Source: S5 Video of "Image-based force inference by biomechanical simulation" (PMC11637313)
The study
The authors infer cell forces in early C. elegans embryos from cell shapes in microscope images, using mechanical simulations. To test the inferred surface tensions, they cut the actomyosin cortex of living embryos with a pulsed UV laser and film it.

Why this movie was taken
It is an example from the one-cell embryo (zygote, P0), used to check the ablation procedure. The caption says the posterior cortex is ablated during "70% polarization" (sample 220914-E2); the methods call this the 70% retraction stage. Strain RJ012: F-actin in red (Lifeact::mKate2), non-muscle myosin NMY-2 in green (NMY-2::GFP); overlap looks yellow. Zygote cuts were 8 µm lines parallel to the anterior-posterior axis, with the laser on for 500 ms. Embryos were slightly compressed, in medium with 4% sucrose. One confocal z-slice focused on the cortex, single panel, 26 µm wide, 1.05 s per frame, 29 frames (about 30 s). No clock, scale bar or labels; the frame of the cut, its position and the embryo's orientation are not marked.

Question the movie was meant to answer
How, if at all, does the cortex around the cut change afterwards, where, and how fast?

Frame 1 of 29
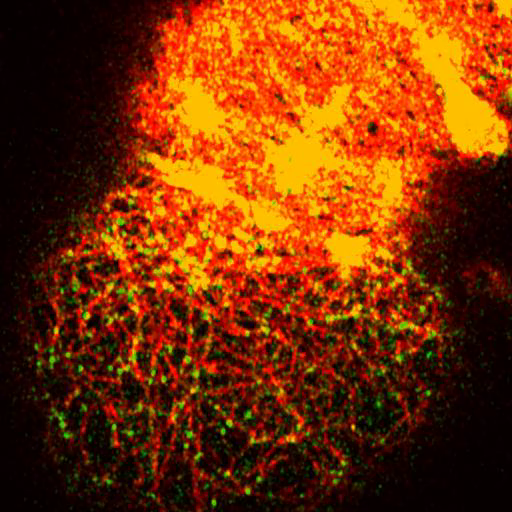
This is the actomyosin cortex of the one-cell embryo: a thin F-actin meshwork (Lifeact) under the plasma membrane, pulled on by non-muscle myosin NMY-2. From other work, a cue from the sperm centrosome lowers RhoA activity and contractility at the future posterior. The cortex then flows anteriorly, helping carry anterior PAR proteins with it, until a contractile cap covers only part of the zygote.

Here that retraction is well advanced. One domain, presumably anterior, is packed with F-actin and holds large patches where both markers saturate, so its contractile foci have merged in the image and relative amounts there cannot be read. The other, presumably posterior, has a loose mesh of separate filaments and bundles with small, scattered NMY-2 puncta. The transition spans only a few micrometres, and the cell outline narrows near it, possibly a pseudocleavage furrow. The fading at the posterior edges is probably cortex curving out of the focal plane.

The cut asks how much tension this sparse posterior network carries. A taut, elastic cortex should recoil from a cut within seconds, mostly at right angles to it; a slack one should barely open. I see no clear linear gap yet, so this mesh is the provisional baseline.

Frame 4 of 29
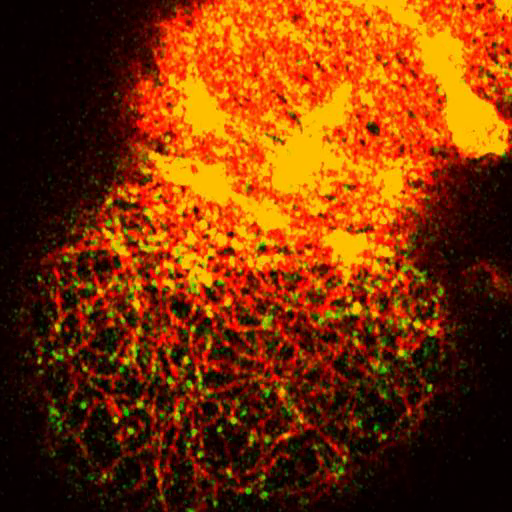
The posterior network flows toward the cap while it remodels, with no sign of a cut yet. Over about 3 s its filaments and NMY-2 puncta move anteriorly together by roughly 0.1-0.3 µm, a few micrometres per minute, whereas the cap creeps at under 1 µm/min. Polarizing flow is therefore still running and piles cortex up at the transition. In other work on this zygote the flow averages about 4 µm/min at its height, and about 3 µm/min persists just posterior of the midpoint late in polarization (PMC13630317).

Within the moving mesh, thin Lifeact-labelled filaments appear or fade and openings change shape, while longer bundles stay recognisable. Near the transition, one larger NMY-2 punctum stands out in the last two frames, perhaps a local cluster forming, though focus could contribute. Cortical actin and myosin are known to turn over within about 10-30 s (PMC13630317), so ordinary turnover plus small contractions fits.

None of the openings lengthens into a slit along the anterior-posterior axis. The two halves of the mesh drift apart sideways very slowly, at about 0.03 µm/s; a real response to the cut must exceed this drift.

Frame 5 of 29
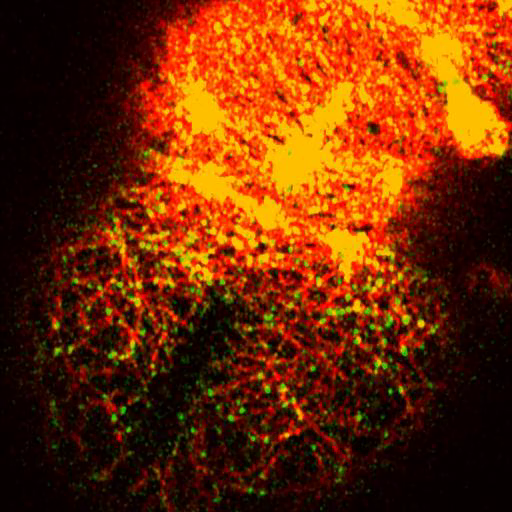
The laser has now severed the sparse posterior cortex, and its flanks begin to recoil. Within one frame step, a gap depleted of both Lifeact and NMY-2 replaces continuous mesh, running obliquely from just below the transition toward the posterior, roughly along the embryo's long axis. It is about 8-9 µm long, close to the planned cut, and Lifeact inside falls to about a fifth of its earlier level, far beyond turnover.

The gap is already about 2.6 µm wide, but most of that must be direct destruction and bleaching. Recognisable mesh 2-3 µm from the cut line on either side moves apart by only about 0.14 µm in this step, against about 0.03 µm per step before. The cortex therefore carried some tension across the cut, but modest. One flank retracts more than the other, and the outward motion on the weaker side fades within about 5 µm. No speed is exact, because the moment of the cut within the step is unknown.

The anterior cap keeps its main patches in place, so the cut does not visibly tear it. The whole field, cap included, dims in the same step, so small changes in patch outlines there need not be mechanical.

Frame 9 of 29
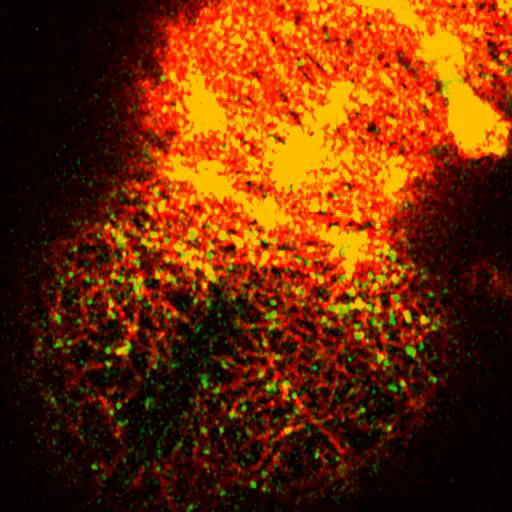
The severed posterior cortex is still opening, slowly. Over the 4 s since the gap appeared, mesh on its two flanks moves apart by a further 0.3 µm or so, about 0.07 µm/s, roughly half the pace of the cut step but at least twice the sideways drift before the cut. Such sluggish, continuing recoil fits a viscous network releasing modest tension rather than a taut spring. The visible gap widens only slightly, to almost 3 µm, so direct laser damage or bleaching still accounts for most of its width.

The flow toward the cap continues on both flanks, carrying their filaments and myosin clusters anteriorly at a few micrometres per minute, so the cut has not stopped polarizing flow.

Repair is at most beginning. NMY-2 signal inside the gap rises by about half from its minimum, as faint speckle, and one small cluster brightens near the margin, while Lifeact stays near a fifth of its pre-cut level and no mesh spans the gap. Myosin may be arriving from the cytoplasm or adjoining cortex. Filaments projecting from the flanks shift without clearly bridging it.

The anterior cap keeps its main patches.

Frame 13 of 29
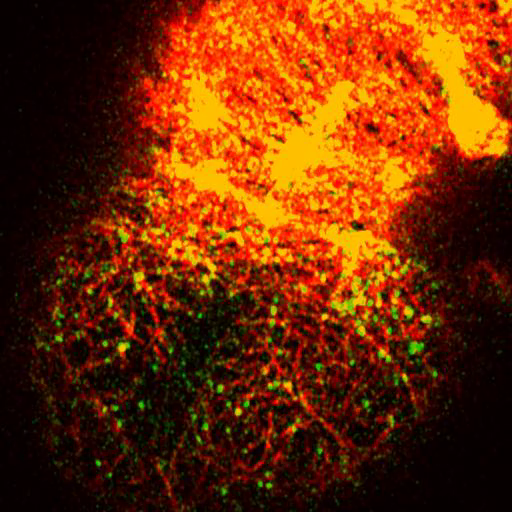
The flanks of the cut keep easing apart: about 8 s after the gap appeared they have separated by another 0.2-0.3 µm, at nearly the same slow rate as before. The visible gap nevertheless narrows to about 2.4 µm after peaking near 3 µm, so filaments are probably growing or swinging into its margins while the cortex behind them still retreats.

Lifeact stays near a fifth of its earlier level in the gap. In other systems Lifeact exchanges rapidly on and off filaments, so bleaching alone should have recovered; actual filament loss is more likely. NMY-2 inside the gap creeps upward but remains mostly fine speckle with a few transient puncta, so this is not yet clear repair.

The surviving mesh keeps remodelling. Filaments on one flank become more distinct, several running obliquely along the gap rather than across it, and longer strands appear elsewhere in the posterior. Turnover or bundling could explain this, as could a slight focus shift.

Away from the cut, flow carries a band of NMY-2 clusters, lying just posterior to the transition, toward a cap patch that moves less. The cortex between them brightens in both markers, joining them into a short spur, as expected where flow compresses actomyosin. The rest of the cap stays in place.

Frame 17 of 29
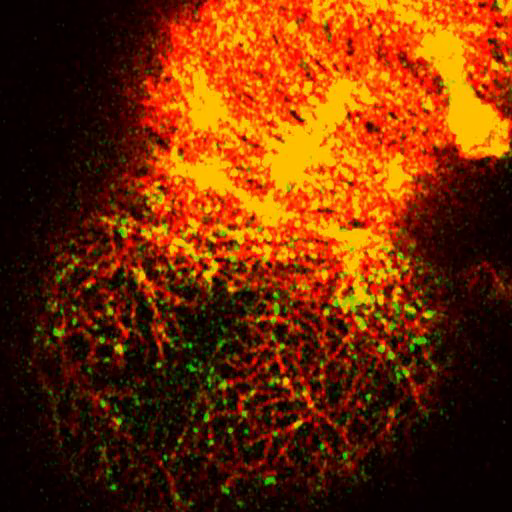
The recoil of the wounded posterior cortex is dying away. From about 8 to 13 s after the gap appeared, its flanks separate by only a further 0.12 µm, back to the drift seen before the cut. Since the gap appeared they have moved apart by roughly 0.7 µm in all, part of which is that drift. A relaxation lasting about 10 s is comparable with the 10-30 s turnover known for this cortex (PMC13630317), so remodelling, not just elasticity, probably sets how it ends. The gap itself remains about 2.5 µm wide.

The surviving actin network reorganises beside the gap. On one flank, separate Lifeact strands become a longer, more continuous bundle running along the margin from a persistent NMY-2 cluster. On the other, the mesh gains distinct branching filaments, some pointing toward the gap but none spanning it. New assembly, or myosin gathering existing filaments, could explain both. Similar strands also sharpen away from the cut, so I would not call this a wound-specific actin ring.

Inside the gap, a few more NMY-2 puncta appear midway and toward the transition, while Lifeact rises only to about a quarter of its earlier level and forms no mesh. Small NMY-2 filaments on or near the membrane are possible. The cap is not pulled toward or away from the cut.

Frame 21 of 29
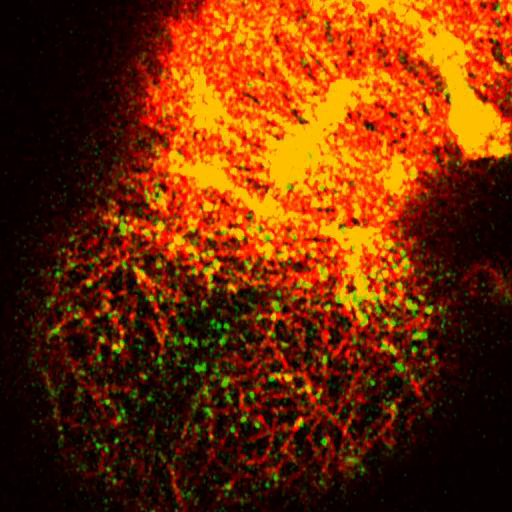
NMY-2 is now gathering inside the cut while F-actin lags. Over about 4 s, the faint myosin speckle gives way to more numerous, brighter puncta in the half of the gap nearer the transition, and the mean NMY-2 signal in the gap comes level with the flanks; the posterior half stays dim. Individual puncta brighten in place inside the gap, not seen arriving from its edges, so local recruitment fits better than transport by flow. Lifeact also creeps up, but only to about 30% of its pre-cut level. Myosin filaments may be assembling on sparse actin below detection or near the membrane, perhaps through local RhoA activity, but no marker here reports that. Without a visible actin mesh to pull on, they probably transmit little force.

About 17 s after the gap appeared, its flanks have all but stopped separating, so the slow recoil is over. Both flanks still drift anteriorly with the cortical flow while finer filaments turn over.

Away from the cut, the actomyosin spur at the transition hardly changes further, although its NMY-2 band is still carried toward the cap. It has formed beyond the cut by continuing flow and contraction, so it is probably not a wound response.

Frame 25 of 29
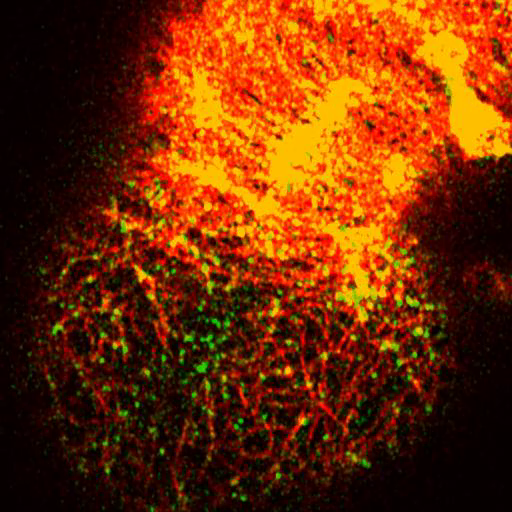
NMY-2 keeps building up inside the cut, now as a persistent patch rather than a scatter of puncta. Over about 4 s the puncta from midway along the gap toward the transition become denser and partly merge into a cluster about 3 µm across. They persist and are carried anteriorly together at about 2-3 µm/min, much like the cortex around them. That shared motion suggests myosin filaments anchored at the membrane or on sparse actin coupled to the flowing cortex, not free in the cytoplasm.

F-actin follows more slowly. Lifeact rises along the whole gap to somewhat over a third of its pre-cut level, whereas NMY-2 reaches about four fifths of its own. Most of this actin is a faint haze; toward the posterior end and along one margin, a few thin strands with NMY-2 puncta become distinct, mostly running along the gap. They could be new assembly, or existing filaments coming into focus; none clearly bridges the flanks.

About 21 s after the gap appeared, the flanks no longer separate and move back together by about 0.05 µm, barely above resolution. The patch is therefore not yet closing the wound by strong contraction. The spur and the cap patches show no further clear change.

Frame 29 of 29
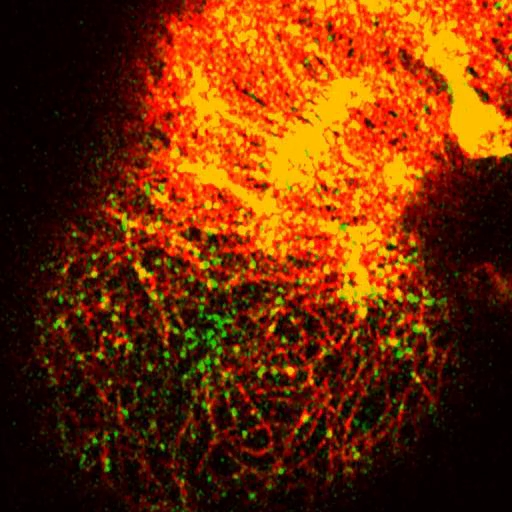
NMY-2 refills the cut ahead of F-actin, but the cortex has not closed it by the end of the movie, about 25 s after the gap appeared. Mean NMY-2 in the gap is back to its pre-cut level and exceeds that of the flanks, in a patch about 3 µm wide and 4 µm long near the transition; its puncta look more closely joined, though individual ones rearrange. Lifeact has recovered only to about 40%, as faint, patchy signal that blurs the margins, so an actin mesh dense enough for that myosin to contract strongly is still not visible.

The surrounding actin keeps turning over. The flanking bundle becomes thinner and more broken, and the branching junction on the other flank loses crossing strands, leaving mostly oblique, roughly parallel filaments. A small actin loop nearby becomes clearer; it does not encircle the wound.

The flanks move together by a further 0.07 µm or so. This slight reversal of the recoil could be contraction by the new myosin or ordinary flow.

Overall, the response is local: an abrupt gap, a slow, modest recoil fading over about 15 s, then myosin accumulation with slower actin recovery, while cortical flow toward the cap continues.

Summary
The one-cell embryo polarizes by gathering contractile actomyosin into a presumed anterior cap, leaving a sparse posterior mesh of F-actin with small NMY-2 puncta. Throughout the movie this mesh still flows toward the cap, at about 2-3 µm/min on average, while the cap moves at under 1 µm/min.

Between about 3 and 4 s (frames 4-5) the laser severs the posterior mesh, leaving a gap about 8-9 µm long and 2.6 µm wide, depleted of both markers. The flanks move apart by about 0.14 µm in that step, then by about 0.07 µm/s until roughly 13 s (frame 13), slowing to a stop by about 20 s. They separate by about 0.8-0.9 µm in all, including slow drift already present before the cut. The visible gap stays 2-3 µm wide because its margins refill.

NMY-2 in the gap rises gradually from the first seconds, forms clear puncta from about 18 s, and by 25-29 s a persistent patch about 3 µm wide in the half nearer the transition. Mean NMY-2 regains its pre-cut level by the end, while Lifeact regains only about 40%. No dense mesh or wound-encircling actin ring appears. In the last 8 s the flanks move back together by only about 0.1 µm. The cap is not torn by the cut.

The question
This movie answers it for one posterior cut. The cortex changes around the cut: a gap appears within one frame step, and the mesh 2-3 µm from it recoils outward, more on one side than the other. The opening is slow, about 0.14 µm in the cut step against 0.03 µm per step before, and fades over 10-15 s. NMY-2 then accumulates inside, ahead of visible F-actin.

This fits a modest, nonzero tension across the cut in a viscous posterior cortex. In the paper's companion cut of an anterior cortex (S4 Video), measured in the same way, the first step opened about 0.19 µm from almost no drift and recoil was mostly over within about 5 s. Earlier ablations likewise found anterior tension perpendicular to the long axis about twice the posterior (PMC13630317). One embryo of each kind cannot establish that difference here. The initial width is mostly laser destruction and bleaching, and the moment of the cut within its step is unknown, so the initial speed is only approximate.

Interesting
1. NMY-2 returns to the wound ahead of F-actin (mainly frames 17-29), brightening in place and then drifting with the cortex. Local RhoA activation or calcium entry could recruit it to the membrane or to sparse actin. I am fairly sure of the order, which the anterior companion cut also shows, but not of the cause; bleached Lifeact could exaggerate it. Test with a RhoA sensor, a calcium reporter, another actin marker and a bleaching-only control.

2. An actomyosin spur forms at the transition, away from the cut, mainly between frames 5 and 17. A band of NMY-2 clusters is carried anteriorly by about 1.3 µm over the movie, toward a cap patch that moves less, and the cortex between them brightens. Compression by flow, perhaps at a forming pseudocleavage furrow, is more likely than a wound response. Confidence in the motion is high, in the cause moderate. Test with uncut embryos and z-stacks.

3. Narrow, roughly parallel slits become more evident in the cap from frame 5. Much of this is probably optical: the whole field dims in the same step, which lowers saturation, and the share of dark area then stays level. Aligned actin or membrane folds may lie beneath. Confidence is low. Test with unsaturated imaging and a membrane marker.

